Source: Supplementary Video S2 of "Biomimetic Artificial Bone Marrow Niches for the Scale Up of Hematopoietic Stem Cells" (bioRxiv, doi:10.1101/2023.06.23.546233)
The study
The authors build artificial bone marrow niches from oil microdroplets in water, coated with a poly(L-lysine) nanosheet and fibronectin. Human bone marrow mesenchymal stem cells (MSCs) are grown on the droplets, then human CD34+ hematopoietic stem and progenitor cells (HSPCs) are added, and the authors test how the HSPCs behave in this co-culture.

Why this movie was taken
It is live imaging of the co-culture on droplets; a companion movie (Video S1) shows the same on flat 2D culture. MSCs, unstained, had grown on the droplets for 7 days; HSPCs were stained with a cell tracker dye (CM-DiI, shown green) and freshly seeded. The grey image appears to be transmitted light, where droplets and unstained MSCs would be seen; the paper does not label individual structures. Single panel, 20x objective, 37 °C and 5% CO2. One image every 5 min for 9 h; the printed clock (hours:minutes) runs from 00:00 to 09:00. No scale bar; the mean diameter of freshly made droplets was about 155 µm.

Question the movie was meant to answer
How do freshly added HSPCs behave over several hours in a culture of MSCs on droplets?

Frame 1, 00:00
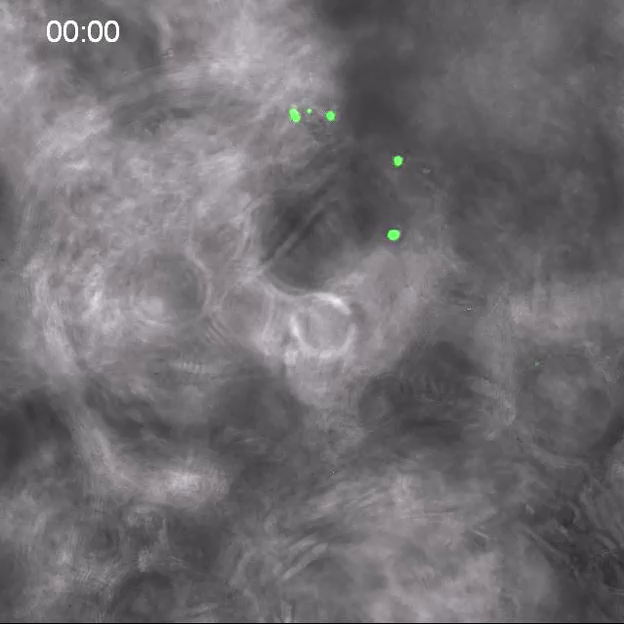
In bone marrow, stromal cells hold HSPCs in place and regulate them through adhesion molecules, matrix and secreted factors such as CXCL12, a chemoattractant read by CXCR4 on the HSPCs. This culture rebuilds part of that niche: MSCs bind through integrins to the fibronectin on nanosheet-coated oil droplets, and after 7 days of growth they should have spread, laid down matrix and bridged neighbouring droplets. The grey image fits such a thick assembly, with curved outlines that are probably droplets and streaked, fibrous material around them that is probably MSCs and their matrix, though individual MSCs cannot be picked out.

The HSPCs enter as small, non-adherent-type cells, marked by CM-DiI, which stays in membranes and reports where a cell is but not whether it is still a stem cell. At the start only a few labelled cells are present, scattered and mostly compact and round, as expected soon after seeding. One is elongated, which could mean a polarising cell or two cells touching; the tiny speck beside it could be a fragment, or a small or out-of-focus HSPC.

A single frame cannot show whether these cells are attached or merely resting on the stroma. The next hours test whether they stay put, crawl over the MSCs, gather together or divide.

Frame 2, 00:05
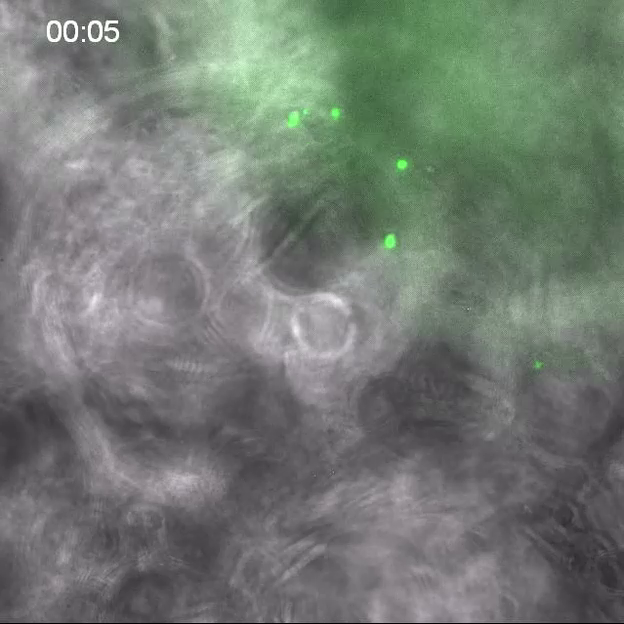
The HSPCs are not fixed in place. Over five minutes each of the four main labelled bodies shifts by about a third to a half of a cell width, while the droplet outlines and fibrous stroma hold position to within about a tenth of a width. They move in different directions: the upper pair edges apart and the two lower cells also diverge, which over this one step argues against stage drift or a single flow carrying them all. The lowest cell also changes from slightly wide to taller than wide, as an HSPC might if its actin cortex were remodelling during amoeboid crawling. A loosely held cell rolling or being jostled could look the same, so one interval cannot establish active migration, firm adhesion or a pull toward CXCL12.

The new diffuse CM-DiI-channel signal spreads across droplets and stroma without cell outlines, so it is more likely out-of-focus light or altered display scaling than dye passing into MSCs. The faint speck far to the right is also clearer, but still too small to call an HSPC.

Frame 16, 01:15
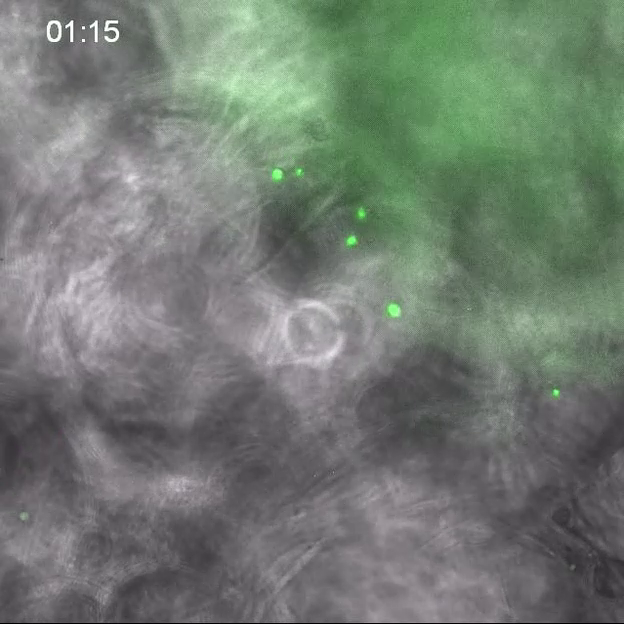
Over this interval the HSPCs travel without settling or dividing. The four main labelled bodies move about four to eight cell widths at a fairly steady pace, all toward the lower part of the field, and the small body far to the right covers about two and a half widths the same way. The fibrous stroma mostly shifts by less than one width, so carriage by contracting MSCs explains little. The shared direction weakens my earlier argument against a common flow: sliding down a curved droplet surface or slow convection could contribute. The travelling cells also stay nearly round, whereas on flat MSC layers migrating HSPCs are typically elongated and round ones mostly stay still (PMC4620509), which fits sliding at least as well as crawling. Unequal distances and different sideways paths still leave room for amoeboid movement, and a CXCL12 gradient remains untested.

Two cells converge to within about two cell widths by 01:05 and then travel on together without touching. The speck beside the uppermost cell swings around it but stays close, so it could be tethered or a small cell on the same route. Two fainter bodies come into view near the left margin by 00:25 and glide about four widths toward that edge, sideways from the others, so one uniform flow cannot explain every path. One leaves the field and the other remains, its label dimming.

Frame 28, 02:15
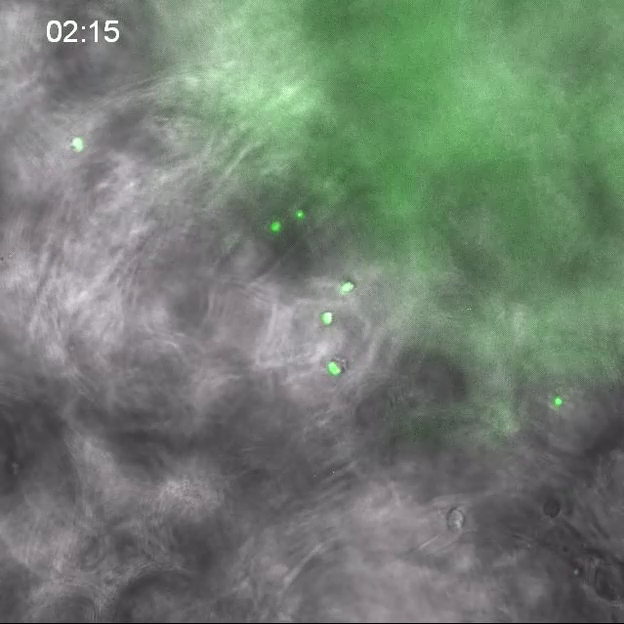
The HSPCs keep travelling in the same general direction but at very different rates. Three cells cover about six cell widths toward the lower part of the field, the uppermost about four and its companion speck about three, while the small body far to the right shifts by less than one. No uniform flow carries them all, but a slope that differs from place to place would do so as well as crawling would. The stroma moves less than about a cell width, so it does not carry them. Two neighbours stay about two to three widths apart for the whole interval, as if following the same route rather than binding each other, although one swerves sideways near the end. The uppermost cell slows after 01:45. Its companion speck first falls behind, then closes up, so it is not on a fixed tether.

The three faster cells enter the place where a ring-shaped outline, probably a small droplet, fades between about 01:25 and 01:45. There they look sharper and irregular, the lowest with a grainy patch on its trailing side from about 02:05, perhaps a cell rear or adjoining debris. A depth change, stromal remodelling or refocusing could explain this. Another labelled cell appears at upper left by 02:15, probably from another depth, and an unlabelled rounded body has appeared at lower right. No division is visible. Local currents could still contribute.

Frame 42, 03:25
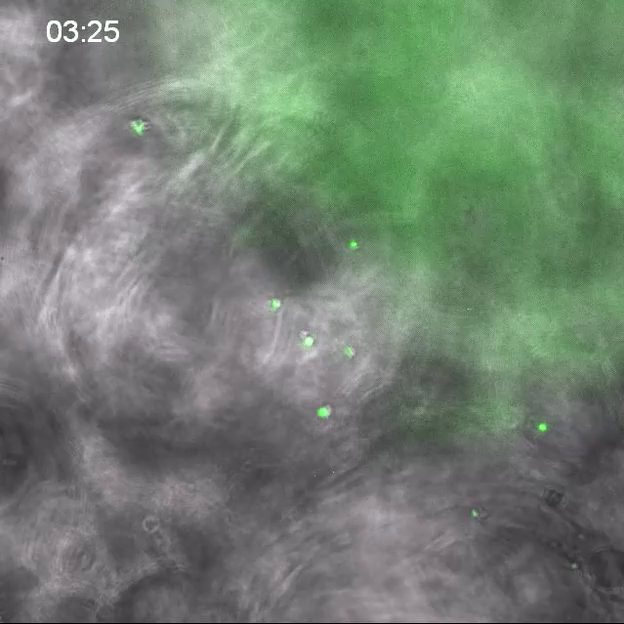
Most HSPCs still share one general direction, but one cell now turns in a way that a single flow would not produce. The upper-left cell climbs, turns sideways, then descends by 03:25, an arch of about nine cell widths, while the central cells move mostly downward. As it descends, at about 03:10–03:15, it trails a thin process behind it, as a cell would with a uropod or a last adhesion at its rear, and it ends with an irregular, lobed outline, suggesting cortical protrusions. This is the best sign so far of active crawling, though a curved stromal surface could guide the cell, the tail could be clinging debris, and the lobes could be blebbing from damage.

The two central cells that have travelled side by side meet at about 02:40, separate slightly, touch again near 03:00, then part to over three cell widths. Any adhesion between them is weak, and overlap at different depths could mimic contact. The speck leaves the uppermost cell by several cell widths on its own sideways course, so it is better read as a separate labelled cell.

The rounded body I called unlabelled now has a small CM-DiI spot beside it: perhaps a weakly stained cell, or one carrying labelled debris. No division is evident.

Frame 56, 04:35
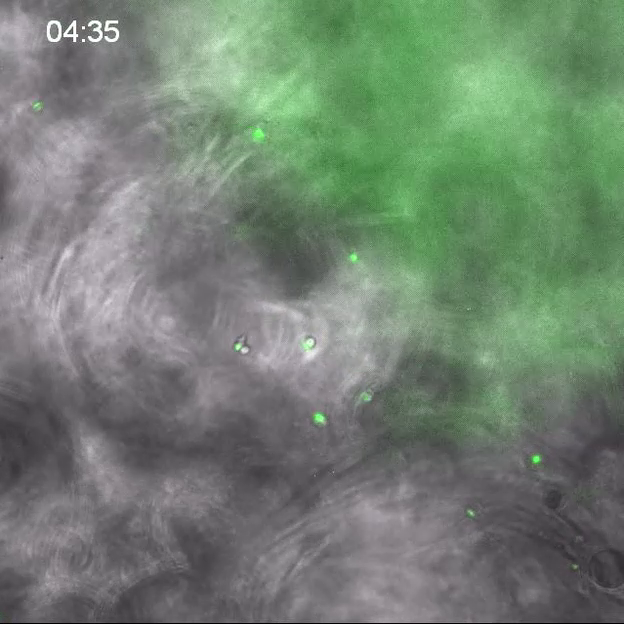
The HSPCs now split into roaming and nearly stationary cells, as if some had gained a firmer hold while others kept travelling. The upper-left cell rounds up from its lobed outline and travels about nine cell widths sideways at a fairly steady pace, so blebbing from damage is less likely there. Two central cells end within about half a cell width of where they began. Integrin binding to fibronectin or stroma could arrest them, as could a pocket between droplets; one still changes outline in place, so it is probably not inert.

Another central cell descends about four widths, then from 04:05 stops being a single body: pale rounded beads, one to three at a time, come and go around its CM-DiI-labelled core from one frame to the next while it slows. Division would normally share membrane dye between two daughters, so blebbing, or contact with unlabelled debris, fits better. A further central cell moves about three and a half widths and turns faint and grainy as it reaches a curved rim, perhaps passing to another depth. A labelled cell also enters from the left margin. The fibrous stroma largely holds position, so wholesale MSC movement cannot explain these different paths.

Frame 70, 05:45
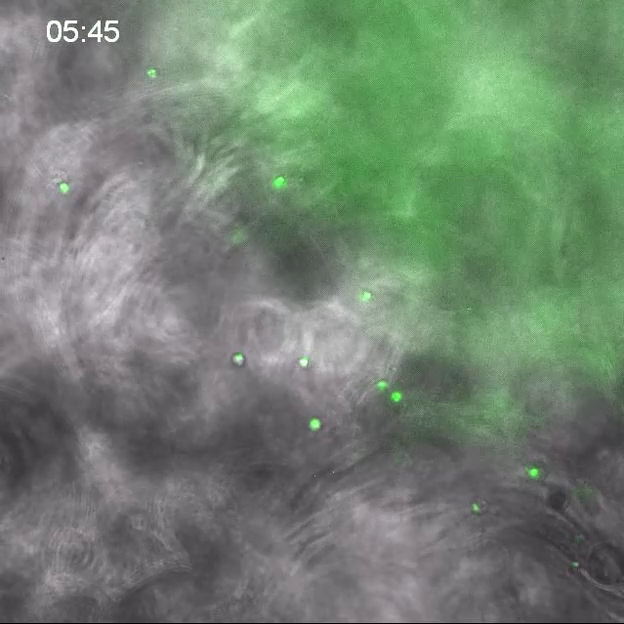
The HSPCs keep the same split, and one traveller now parks: the cell far to the right, which had been moving at a few widths an hour, stops at about 05:00 and then holds its place. Adhesion to stroma or trapping between droplets could hold it. The lowest central cell also barely moves. Elsewhere the cell that entered at the left margin travels about ten cell widths at a steady pace along the upper stroma, and another enters from that margin by 05:00. The upper central cell pauses, then turns downward for about four widths, so its direction is not fixed.

The beaded central cell becomes one compact, round body by 05:05, with a smaller labelled area than before. Lobes pulled back into the same cell would explain this, although shed pieces or a small depth change could too. Its neighbour alternates between evenly and off-centre labelled.

By 04:45 a bright labelled cell has appeared beside a faint one. Its much stronger label makes arrival from another depth likelier than division. The faint one regains brightness, and the pair nears contact by 05:45; whether they adhere is open. A blurred, stationary labelled patch near the central dark area may be an HSPC at another depth.

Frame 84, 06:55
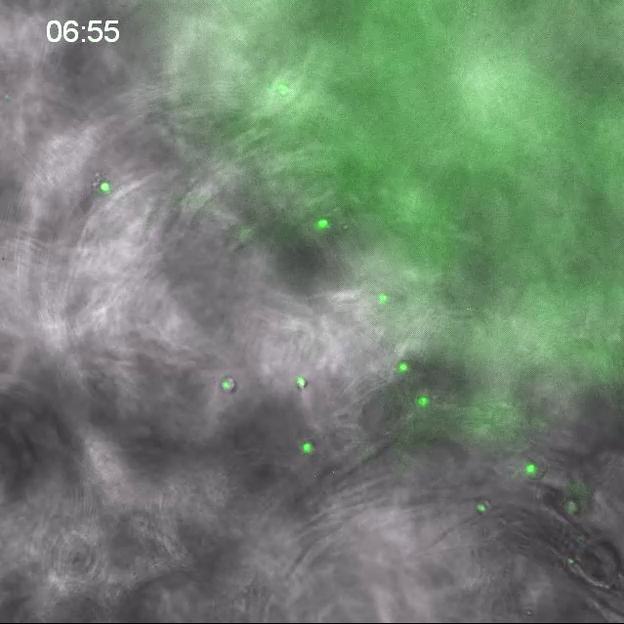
The HSPCs keep the split between roamers and near-residents, and contact still does not hold them together. The pair seen nearing contact stays close, nearest around 06:10, then parts to about three cell widths, so any adhesion was weak or they merely passed at different depths. The upper-stroma cell travels another ten widths or so at a fairly steady pace and ends blurred, perhaps passing beneath stroma. The upper central cell pauses briefly, then moves about four to five widths, keeping within about a cell width of the route that a smaller labelled cell took over four hours earlier. A lasting surface feature, such as a groove, a fibre or a droplet slope, would guide both.

Three lower central cells each shift about two widths the same way. The lowest does so in two sudden steps, near 05:55 and 06:50, with long holds between; the leftmost moves with the first step and the third shifts about half an hour later. Independent slips or short crawls fit better than a steady current, though a brief local disturbance could have moved the first two together.

In the leftmost of these three, CM-DiI sits as a patch that changes position inside a rounded body. Dye gathered in internalised membrane within a turning cell, or focus changes, may explain it. The labelled body coming into view at lower right more likely rose into focus than arose by division, and no division is visible.

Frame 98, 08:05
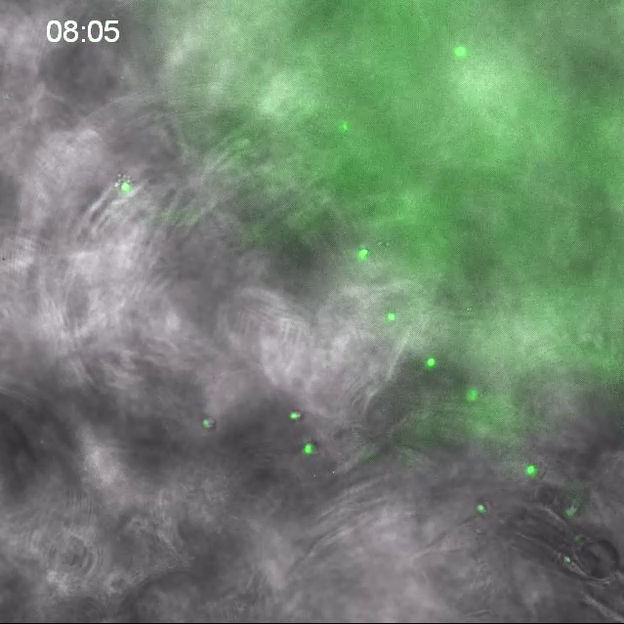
The HSPCs show that slowing down can be temporary: two lower central cells that had been creeping now move farther, so whatever held them, weak adhesion or a pocket between droplets, was reversible. The leftmost drifts about three cell widths, while its neighbour moves in steps, shifting by 07:20, pausing until about 07:40, then moving again. The lowest central cell and two lower-right cells stay put, so a current sweeping this whole region is unlikely.

Another cell moves about three widths sideways between 07:05 and 07:40, then nearly stops and dims, perhaps entering a deeper pocket. The blurred upper-stroma cell becomes compact and sharp, consistent with a change in depth, then travels on close to the line that one of the first cells took in its opening hour, again as if a fixed surface route guided both. A further labelled cell enters from the top edge by 07:20.

Unlabelled granules accompany two cells, suggesting tethered debris or shed cell fragments. Arc-shaped stromal texture changes near the centre, but the stroma as a whole shifts by about half a cell width or less, too little to carry the cells that moved. No division is visible.

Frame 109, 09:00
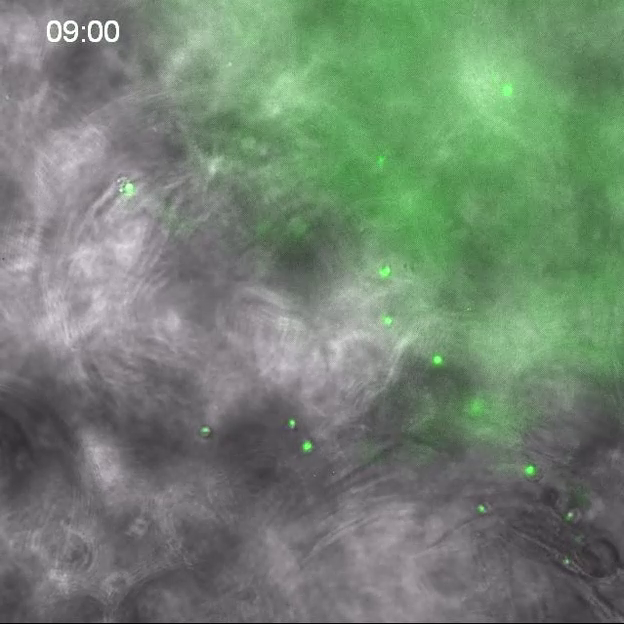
Most HSPCs are now held in place and only a few still roam, which strengthens the idea of temporary holding sites. Three cells in the upper and central stroma travel about two to four and a half cell widths. They do so in steps: the topmost barely moves until 08:25, jumps by 08:30, slows, then advances again. The central one pauses and steps at its own times while its outline turns lobed, and a cell about four widths away scarcely shifts. This stop-and-go fits amoeboid crawling with intermittent adhesion, or slipping between holds. The three share a rough direction, but the stroma moves by about half a width or less, so it does not carry them; a slope or a chemical cue could still bias them.

The cell on the left stroma has stopped with its granules clumped against it, and the two lower cells that had left their places now shift less than a width. Nearby fibrous texture gathers into a bright node, perhaps MSC contraction or a focus change.

Over nine hours, the HSPCs mix travel, brief contacts and reversible residence, with travel commonest early and holding commonest late, and no division seen. Crawling versus sliding, adhesion versus trapping, and any role for CXCL12 remain untested.

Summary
This artificial niche offers HSPCs what marrow stroma provides: fibronectin and MSC-made matrix for adhesion, and probably secreted cues such as CXCL12, none of which is visible here. At 00:00 the few CM-DiI-labelled HSPCs in focus were mostly compact and round. In the first three hours they travelled more than two cell widths per half hour, most in one shared direction and still nearly round, while the stroma hardly moved, so sliding on droplet slopes is as good an explanation as crawling. One cell then arched up, across and down (by 03:25), briefly trailing a thin process and forming lobes, the best sign of active crawling. By 04:35 some cells were nearly stationary while others roamed, and after 03:00 the typical pace fell below one width per half hour. Two pairs of neighbours travelled within about three widths of each other for one and a half to two hours, touching or nearly touching (02:40–03:00, 06:10), then separated. Holding was sometimes temporary: two lower central cells moved on by 08:05, then slowed by 09:00. More labelled cells were in view at the end, from the field edges and probably other depths; no division was seen. Individual MSCs could not be resolved.

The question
Freshly added HSPCs first travel quickly through the co-culture, then increasingly stay put, and they accompany one another without forming lasting clusters. The movie answers this partly. Frames from 00:00 to 02:15 show the early shared travel; the far-right cell covers nearly eight widths until about 05:00, then stays within half a width until 09:00 while others advance, so holding is local. On flat MSC layers in the companion movie, the labelled HSPCs that could be followed moved only about half a width per half hour or less, with no shared direction, so the fast directed travel seems to belong to the droplet culture. This compares one field of each. The movie cannot show whether cells grip MSCs, matrix or droplet surface, or are merely trapped, because MSCs are unstained and depth is unresolved. It cannot show stemness, and nine hours is short for division: in one study of single cord-blood CD34+ cells the first division came at 35–80 h (PMC5531424).

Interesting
First, holding sites may be local and reversible: two lower central cells left theirs, while others stayed parked for hours. I am fairly sure of the pausing, unsure of its cause. Labelled MSCs, confocal imaging, integrin β1 or α4 blockade and cell-sized inert beads would separate adhesion from trapping.

Second, CM-DiI sits off-centre in some rounded bodies (04:35, 06:55), and one cell surrounded itself with short-lived pale beads from 04:05 and was compact again by 05:05. This could mark a uropod, which carries CD133 in polarised CD34+ cells (PMC5531424), reversible blebbing or internalised membrane. Confidence is low, since focus or debris could mimic it. Confocal imaging with CD133, endosome and cell-death markers would test this.

Third, cells drifted in a shared direction early, and two later cells retraced, to within about a cell width, routes taken hours before. A fixed groove, slope or fibre would explain this more simply than a passing current; a stable CXCL12 gradient could too. I am fairly sure of the drift and the retraced routes, unsure of their cause. Stroma moved too little to carry the cells. Tracking beads alongside cells, with and without the CXCR4 blocker AMD3100, on a mapped droplet surface would distinguish sliding from guidance.

